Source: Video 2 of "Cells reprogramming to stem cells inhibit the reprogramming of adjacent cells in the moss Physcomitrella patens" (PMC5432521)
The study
The authors use a laser to kill chosen cells in pieces of excised gametophore leaf, leaving one, two or three cells alive, and film the survivors to study how differentiated leaf cells change fate and whether neighbouring cells influence each other.

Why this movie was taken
It follows a single isolated leaf cell with no living neighbour. The cells around it were ablated but remain visible in bright field. The line (RM09 #35) carries GFP driven by the promoter of RM09, a gene known from earlier work to be expressed in protonemata (the filamentous tissue) and not in leaf cells. Green is GFP, reporting promoter activity; grey is bright field. Single panel, under white light that is switched off for fluorescence capture. The clock at upper left gives hours after isolation, 0 to 72 h; the stated frame interval for this experiment is 20 min, but it may differ in this file. Scale bar 20 µm.

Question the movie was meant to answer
Does the RM09 promoter's activity change in a leaf cell after isolation, and if so when and where, relative to any visible changes in the cell?

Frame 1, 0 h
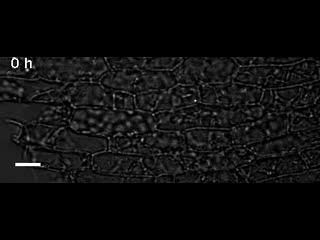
The gametophore leaf of Physcomitrella is mostly one cell layer thick, so each cell is a walled, photosynthetic unit joined to its neighbours through shared walls. In the intact leaf these cells stay differentiated and do not divide. Earlier work shows that, once cut out or wounded, they can re-enter the cell cycle and become chloronema apical stem cells, which grow by tip growth and rebuild protonemata. Laser killing of the surrounding cells removes living neighbours, so the experiment asks whether one cell can make this switch alone. The RM09 promoter driving GFP reports when a gene associated with protonemata turns on.

At 0 h the survivor is most likely the elongated cell, roughly 70 by 20 µm, near the cut end, packed with evenly spread rounded bodies that are probably chloroplasts. Its neighbours keep their walls but hold only disordered remnants or look empty, as expected after ablation; a smaller granular patch at the leaf edge is harder to classify. The survivor still has its leaf-cell outline, with no new cross-wall or outgrowth, and no GFP is detectable. RM09 promoter activity is therefore below detection at the start, consistent with leaf identity, giving a baseline for judging later change.

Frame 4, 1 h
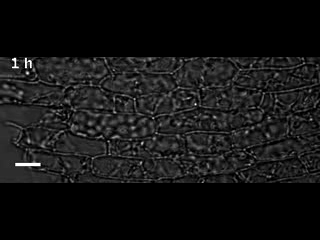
The isolated cell stays alive-looking and leaf-like through its first hour, with no detectable GFP, so RM09 promoter activity has not visibly responded to the loss of neighbours. Its chloroplasts remain discrete and spread through the cell, some lying flattened along the side wall. The contents still fill the space out to the walls, with no sign of the shrinkage or collapse expected if the laser had also damaged this cell. Individual chloroplasts shift only slightly. Part of their sharper appearance probably comes from a small focus change, so I would not read it as a directed chloroplast response.

The ablated neighbours keep their walls and the same disordered remnants, and the survivor has neither a new cross-wall nor an outgrowth. Wound signalling and early transcriptional changes may already be under way, but bright field and this reporter would not show them; GFP also needs time to be made and mature, so its absence at 1 h cannot exclude very recent promoter activation.

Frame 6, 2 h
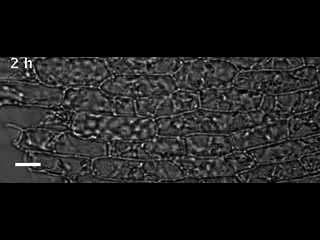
The isolated cell is rearranging its chloroplasts, which shows that its cytoplasm is still working. At 1 h the chloroplasts were spread fairly evenly across the cell face. By 2 h more of them appear edge-on as flattened profiles along both long walls and at the end near the cut, leaving wider gaps between those in the middle. Remnants in the ablated neighbours largely keep their positions, so a focus change alone is unlikely to explain the shift, though it may exaggerate it.

In other work on Physcomitrella, chloroplasts move along actin filaments and microtubules, and strong light drives them toward side walls. Here the cause could be the white light, wounding or reorganisation of the cytoplasm; the movie cannot separate these. The cell still fills its walls, so turgor is probably intact.

GFP remains undetectable, and there is no outgrowth or new cross-wall. Chloroplast movement therefore precedes any detectable RM09 promoter activity, but is not in itself evidence of reprogramming.

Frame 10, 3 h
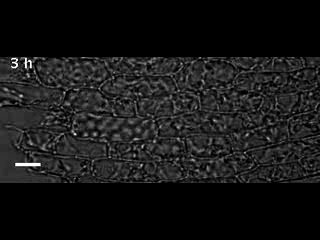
The isolated cell keeps shifting its chloroplasts but shows no step toward a new fate. The gaps in the middle of the cell seen at 2 h have partly filled, and by 3 h rounded, face-on chloroplasts are spaced more evenly across it, with a few still flattened along the long walls. The respacing began before the last image, which is dimmer and has altered wall contrast, probably from a focus or illumination change, so I trust the general redistribution more than individual chloroplast shapes.

This weakens my 2 h suggestion of a move to the side walls: under unchanged white light, sustained avoidance should have kept the chloroplasts there. Local, reversible repositioning, probably on the cytoskeleton, fits better. It also argues that the cell remains alive, since remnants in the ablated neighbours largely hold their places.

GFP is still undetectable, with no cross-wall or outgrowth, so any early reprogramming remains invisible to this reporter.

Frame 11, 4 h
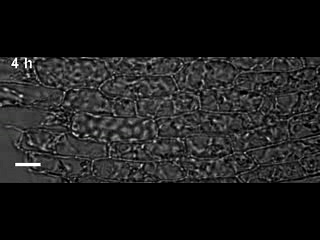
The isolated cell keeps its cytoplasm mobile but still shows no change of fate. Its chloroplasts, evenly spaced at 3 h, are now less regular: several have merged in outline around a darker spot mid-cell, and more lie flattened against the wall at the corner nearest the cut end. The remnants in the ablated neighbours hold their positions, so this is movement inside a living cell, although the slightly stronger contrast throughout exaggerates the chloroplast edges. Chloroplasts returning to one wall after leaving it supports local, back-and-forth repositioning over a steady light-avoidance response.

The mid-cell grouping could be chloroplasts gathered around the nucleus, as happens in other plant cells, but the nucleus cannot be identified here and chance overlap would look the same.

GFP remains undetectable, and the cell has neither bulged nor formed a cross-wall. RM09 promoter activity has therefore not reached a detectable level four hours after isolation.

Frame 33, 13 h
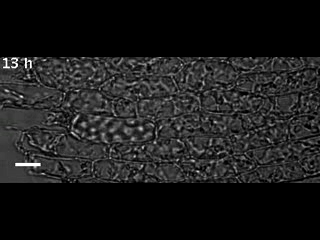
The isolated cell seems to be rounding out where its dead neighbours no longer press back. At 4 h it was nearly rectangular; from about 8 to 10 h its end near the cut becomes more curved, and by 13 h its lower long wall bows slightly into the ablated cell beside it. Turgor pushing against walls that lack counter-pressure would explain this, perhaps with some wall loosening, although a focus shift has also sharpened the edges. The outline change is small and spread along the cell, so it is not a tip-growing outgrowth.

The chloroplasts now look more separate and keep exchanging positions. The mid-cell grouping seen at 4 h loosened within about an hour, which weakens my suggestion of a gathering around the nucleus. One rounded body toward the end away from the cut has stayed in place since about 5 h; it could be the nucleus or a stationary chloroplast.

There is still no cross-wall or detectable GFP, so RM09 promoter activity remains below detection at 13 h.

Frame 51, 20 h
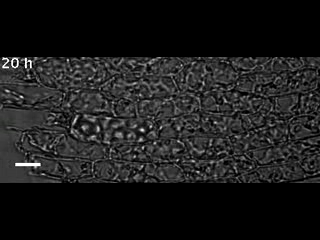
The isolated cell has begun reorganising its contents along its length, a more ordered change than the earlier back-and-forth repositioning. Until about 16 h its chloroplasts stay scattered. From 18 to 19 h more of them lie flattened along the wall facing the cut and the upper long wall, and by 20 h those nearest the cut form a loose group around a central body, separated from the rest by a narrow gap across the cell.

In other work, reprogramming Physcomitrella leaf cells move the nucleus and cytoplasm before an asymmetric division, and this could be such a preparation. However, neither a nucleus nor a continuous cross-wall can be identified, and the gap could simply be a space between chloroplasts.

The far end wall becomes less distinct from about 18 h while the ablated neighbours barely change. This suggests a local change in the wall or its tilt, but I see no outgrowth. GFP remains undetectable, so the rearrangement precedes any visible RM09 promoter activity.

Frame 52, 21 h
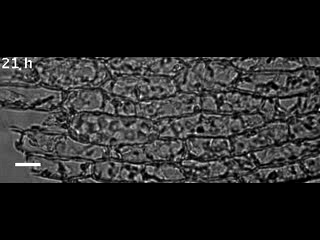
The isolated cell shows no convincing step toward division in this hour. Its chloroplasts now appear spread along the whole cell, and the narrow gap that set apart the group nearest the cut at 20 h is no longer clear. A new cross-wall would persist, so this argues that the gap was only a space between chloroplasts, and it weakens my suggestion of preparation for an asymmetric division. Some chloroplasts have probably moved, but a focus change has altered walls and remnants in the dead neighbours too, so I cannot separate real movement from a different optical plane.

The cell still fills its walls, and its long wall on the side that bowed by 13 h remains convex, consistent with maintained turgor. Its far end again has a traceable outline, so the blurring I noted from 18 h was probably optical rather than local wall remodelling.

There is no outgrowth or detectable GFP: RM09 promoter activity remains below detection at 21 h, though slow transcriptional or cell-cycle changes could be proceeding unseen.

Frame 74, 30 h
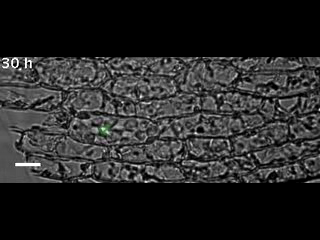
The isolated cell has switched on the RM09 promoter, without a living neighbour. GFP is undetectable through 27 h, faint but distinct at 28 h, and clearly stronger by 30 h, while the ablated neighbours stay unlabelled. Focus and illumination hold steady from 21 h, so the onset is not an effect of the earlier refocus. Because GFP must be made and mature, transcription probably began earlier.

The signal is a compact patch in the half of the cell nearer the cut. Free GFP would normally spread through the cytoplasm, so this is probably nuclear accumulation; the background does not state a nuclear-targeted reporter, but another Physcomitrella reporter line carries a nuclear-localising GFP fusion (PMC6511839). Chloroplasts had gathered around this spot by 28 h, consistent with cytoplasm organised around the nucleus. If so, the stationary body I noted at 13 h toward the other end was more likely a chloroplast, unless the nucleus moved.

The cell has no convincing cross-wall or outgrowth, so activation of this protonema-associated promoter precedes visible division or tip growth. Alone, it does not prove stem-cell fate.

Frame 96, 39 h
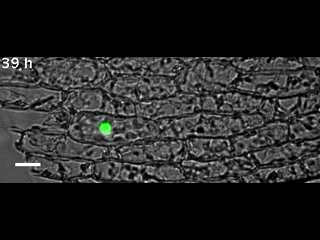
The isolated cell keeps the RM09 promoter active and accumulates GFP, so the onset seen around 28 h was not a brief pulse. The signal strengthens from 31 h to about 36 h, then looks uniformly bright; display saturation could hide any further rise, so I cannot call this a plateau. A stable reporter would also build up under steady transcription, so brightening need not mean that the promoter is accelerating.

GFP has filled out into one smooth, round body about 8 to 9 µm across, which strengthens the nuclear interpretation. This body drifts about 8 µm toward the cut between 35 and 37 h, then comes roughly halfway back by 39 h while surrounding walls stay put. The nucleus is probably being moved by the cytoskeleton, but without a lasting shift toward one end.

Chloroplasts keep rearranging around it. The single GFP body, with no clear cross-wall or outgrowth, gives no sign of completed division or tip growth: strong RM09 promoter activity still precedes both.

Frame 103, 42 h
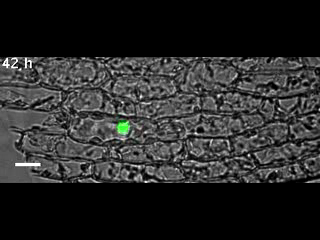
The isolated cell has started to grow out through its end away from the cut, before any sign of division. From about 40 h, fresh contents with rounded, chloroplast-like bodies appear beyond the far end wall and replace the motionless remnants of the dead neighbour. By 42 h this protrusion has a smooth rounded front about 25 µm past the old wall, having advanced at roughly 10 µm per hour, while other ablated cells stay unchanged. Growth confined to one end with an advancing rounded front fits tip growth, as in protonemal cells. Whether it runs through the dead neighbour's space or over its surface cannot be told from this view.

The nucleus moves the same way: the GFP-filled body travels about 15 µm toward the outgrowth between 39 and 41 h, then holds position to 42 h. The movement is one-directional and larger than the drift up to 39 h, which suggests active transport, probably on microtubules or actin, bringing the nucleus toward the growing end and perhaps preparing for division. Chloroplasts thin out in the cut-side interior, perhaps because vacuole fills it.

The nucleus remains single and bright, with no clear cross-wall. RM09 promoter activation therefore precedes visible outgrowth by about 12 h.

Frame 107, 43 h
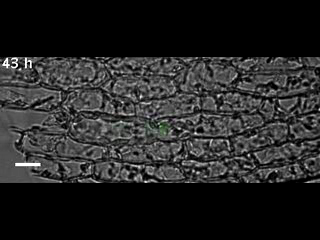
The isolated cell has probably entered mitosis while its outgrowth keeps extending. Its bright nuclear GFP vanishes abruptly soon after 42 h, leaving only a diffuse trace roughly 20 to 25 µm farther from the cut, at the base of the outgrowth. Nuclear envelope breakdown, which in moss releases soluble nuclear proteins into the cytoplasm, fits this better than promoter shut-off, because stable GFP would not be degraded so fast. The walls remain sharp and the chloroplasts keep moving, which argues against focus loss or death, though a weak fluorescence exposure cannot be excluded.

At 43 h a compact GFP patch lies about 34 µm farther from the cut than the old nucleus, just beyond the old end wall, and is probably a daughter nucleus re-importing GFP. A fainter haze lies on its cut side and may be cytoplasmic GFP between separating nuclei; an even weaker trace in the leaf-cell body is too faint to call a second nucleus. No new cross-wall is convincing yet, so cytokinesis is unproven.

The outgrowth's front is now nearly 30 µm past the old wall, so tip growth began before mitosis. RM09 promoter activation came some 14 h before the GFP loss.

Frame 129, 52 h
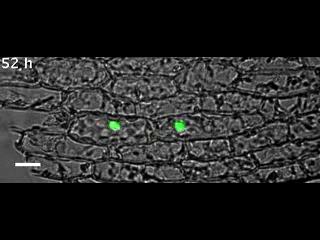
The isolated cell has divided, without any living neighbour, cutting off its outgrowth as a separate cell. By 45 h a thin, straight cross-wall spans it between two GFP-labelled bodies; it stays in place and becomes clearer, as expected of a cell plate maturing into wall. It lies about 65 µm from the cut-side end, slightly inside the old end wall, so one daughter keeps most of the leaf cell and the other holds the outgrowth. This confirms the mitosis I inferred at 43 h and makes a mere weak exposure an unlikely explanation for the GFP loss.

The outgrowth nucleus is bright by 44 h and the leaf-cell nucleus by 46 h, probably as their envelopes re-import GFP. They move apart from about 33 to 54 µm, mostly before 50 h, probably carried by the cytoskeleton toward the interiors of their daughter cells.

The outgrowth's front goes from about 36 µm past the old wall at 45 h to only about 43 µm by 52 h. It slows where it meets a dark remnant in the dead neighbour, which shifts a few micrometres ahead of it before disappearing, so the remnants probably resist it.

Both daughters hold reporter, but inherited GFP and continued RM09 promoter activity cannot be separated. Outgrowth followed by asymmetric division fits formation of a chloronema apical cell; only further division would show stem-cell behaviour.

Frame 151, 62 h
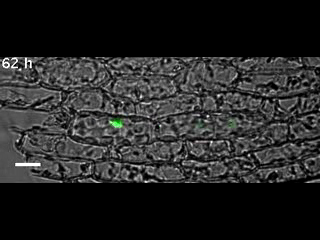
The daughter farther from the cut has probably divided again, while its sister has not. Its bright nuclear GFP disappears between 59 and 60 h, and two faint bodies about 26 µm apart appear by 62 h, as expected if GFP is released in mitosis and re-imported by new nuclei. The sister nucleus stays bright, ruling out a weak exposure. A faint transverse line midway between them may be a cell plate.

Before this, the outgrowth resumed fast extension: its tapered front advances about 40 µm between 53 and 60 h, near 6 µm per hour, replacing the dead neighbours' remnants, and then nearly stops close to where that row of dead cells tapers. Its nucleus follows, moving about 25 µm away from the cut while its sister barely moves. A nucleus trailing an advancing apex is the arrangement of tip-growing chloronemata.

Sustained growth at one end and repeated division of the same outer cell strengthen the case for a chloronema apical stem cell. The gap between the two mitoses is about 18 h. The weak GFP after this mitosis probably reflects dilution into the cytoplasm and is not evidence of RM09 promoter shut-off.

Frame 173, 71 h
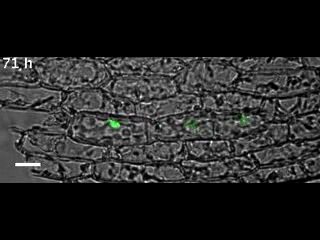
The outgrowing daughter has completed its second division, so the single isolated cell has become a row of three without any living neighbour. A thin cross-wall is clear between its two new nuclei by 64 h and stays in place to 71 h, confirming the cell plate I suspected at 62 h. The outer nucleus moves toward the rounded far end, mostly by 64 h, and the pair separates from about 26 to 40 µm, probably through cytoskeletal transport. A leaf-derived cell that stays undivided beside an outer cell that divides again fits chloronema-like growth, although the tip advances only slightly here.

Both new nuclei slowly regain GFP but remain patchy and much dimmer than the cut-side nucleus, whereas nuclei recovered within about two to four hours after the first mitosis. In the study's companion movie of a single cell with another protonemal reporter, RM55, both nuclei were bright again within about three hours of the second mitosis. Mitotic dilution, my 62 h explanation, is therefore probably incomplete: weaker RM09 promoter activity, or nuclei lying out of focus, could contribute. The cut-side cell keeps its bright nucleus and shows no sign of mitosis.

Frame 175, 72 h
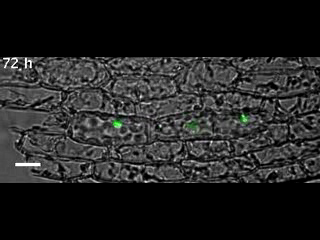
The row of three cells enters no new division by 72 h, but the outer cell's nuclear GFP becomes brighter and more compact within the last frame interval, while the middle nucleus stays dim and diffuse. That is fast for new GFP synthesis, so the outer nucleus has more likely moved into focus. This favours focus over weaker RM09 promoter activity as a cause of the patchy signal I noted at 71 h, though it rests on one frame.

The cut-side cell remains active: its nucleus drifts about 2 µm, probably through cytoskeletal forces, while its chloroplasts shift around it. Both cross-walls persist, and the tip does not visibly advance.

Overall, this cell turned on the RM09 promoter detectably by 28 h, about 12 h before the first visible outgrowth and nuclear migration near 40 h, and some 14 h before its first mitosis. Living neighbours were not needed; the movie cannot show whether they would alter the timing.

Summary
A differentiated moss leaf cell grew out and re-entered division after its neighbours were killed, and probably became a protonema-like filament. At 0 h it was a walled cell about 70 µm long, packed with chloroplasts and without detectable GFP. For about a day it showed only chloroplast movement and slight rounding, probably turgor-driven. RM09 reporter appeared at 28 h and built up in a round body, probably the nucleus. From about 40 h the cell protruded through its end away from the cut, reaching about 25 µm past the old wall by 42 h, while the nucleus moved about 15 µm the same way. Soon after 42 h nuclear GFP dispersed, as expected of nuclear envelope breakdown, and by 45 h a cross-wall just inside the old end wall cut off the outgrowth. The outgrowth slowed between 46 and 52 h, then extended at about 6 µm per hour until 60 h, ending nearly 90 µm past the old wall. Its cell divided again from 59-60 h, with a cross-wall clear by 64 h. Its sister did not divide, leaving three cells in a row at 72 h. Chloroplast movement and nuclear transport probably used the cytoskeleton, which is not labelled here.

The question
Yes: RM09 promoter activity rises from undetectable to strong in the isolated cell. GFP is absent through 27 h, distinct at 28 h and clearly stronger by 30 h, mainly in the probable nucleus; dead neighbours stay unlabelled. It precedes visible outgrowth and nuclear migration (about 40 h) by some 12 h, mitosis (42-43 h) by some 14 h, and the cross-wall (45 h). Outgrowth in turn precedes mitosis by about 2 h. Transcription started before GFP was visible, and a refocus at 21 h makes very weak earlier signal harder to exclude. Later promoter activity cannot be separated from inherited GFP.

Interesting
First, the outgrowth and the nucleus moved away from the cut. The cell may keep leaf polarity or sense the wound. The movement is clear; its cause is unknown, since one cell cannot exclude chance. Isolating cells at different distances and orientations from the cut, with microtubule and actin markers or inhibitors, would test this.

Second, only the outgrowing daughter divided again, about 18 h after the first mitosis, although both held GFP. RM09 reporter may therefore mark a shared reprogrammed state rather than stem-cell identity, or simply be inherited. I am confident of the difference up to 72 h, less of its meaning. Longer filming with a destabilised reporter and cell-cycle and apical-cell markers would help.

Third, nuclear GFP recovered more slowly and patchily after the second mitosis than after the first, whereas in the companion single-cell RM55 movie nuclei were bright again about three hours after the second. This could mean weaker promoter activity, mitotic dilution or, more likely for the outer nucleus, focus. Confidence is low. Z-stacks with a constitutive nuclear marker would separate these.

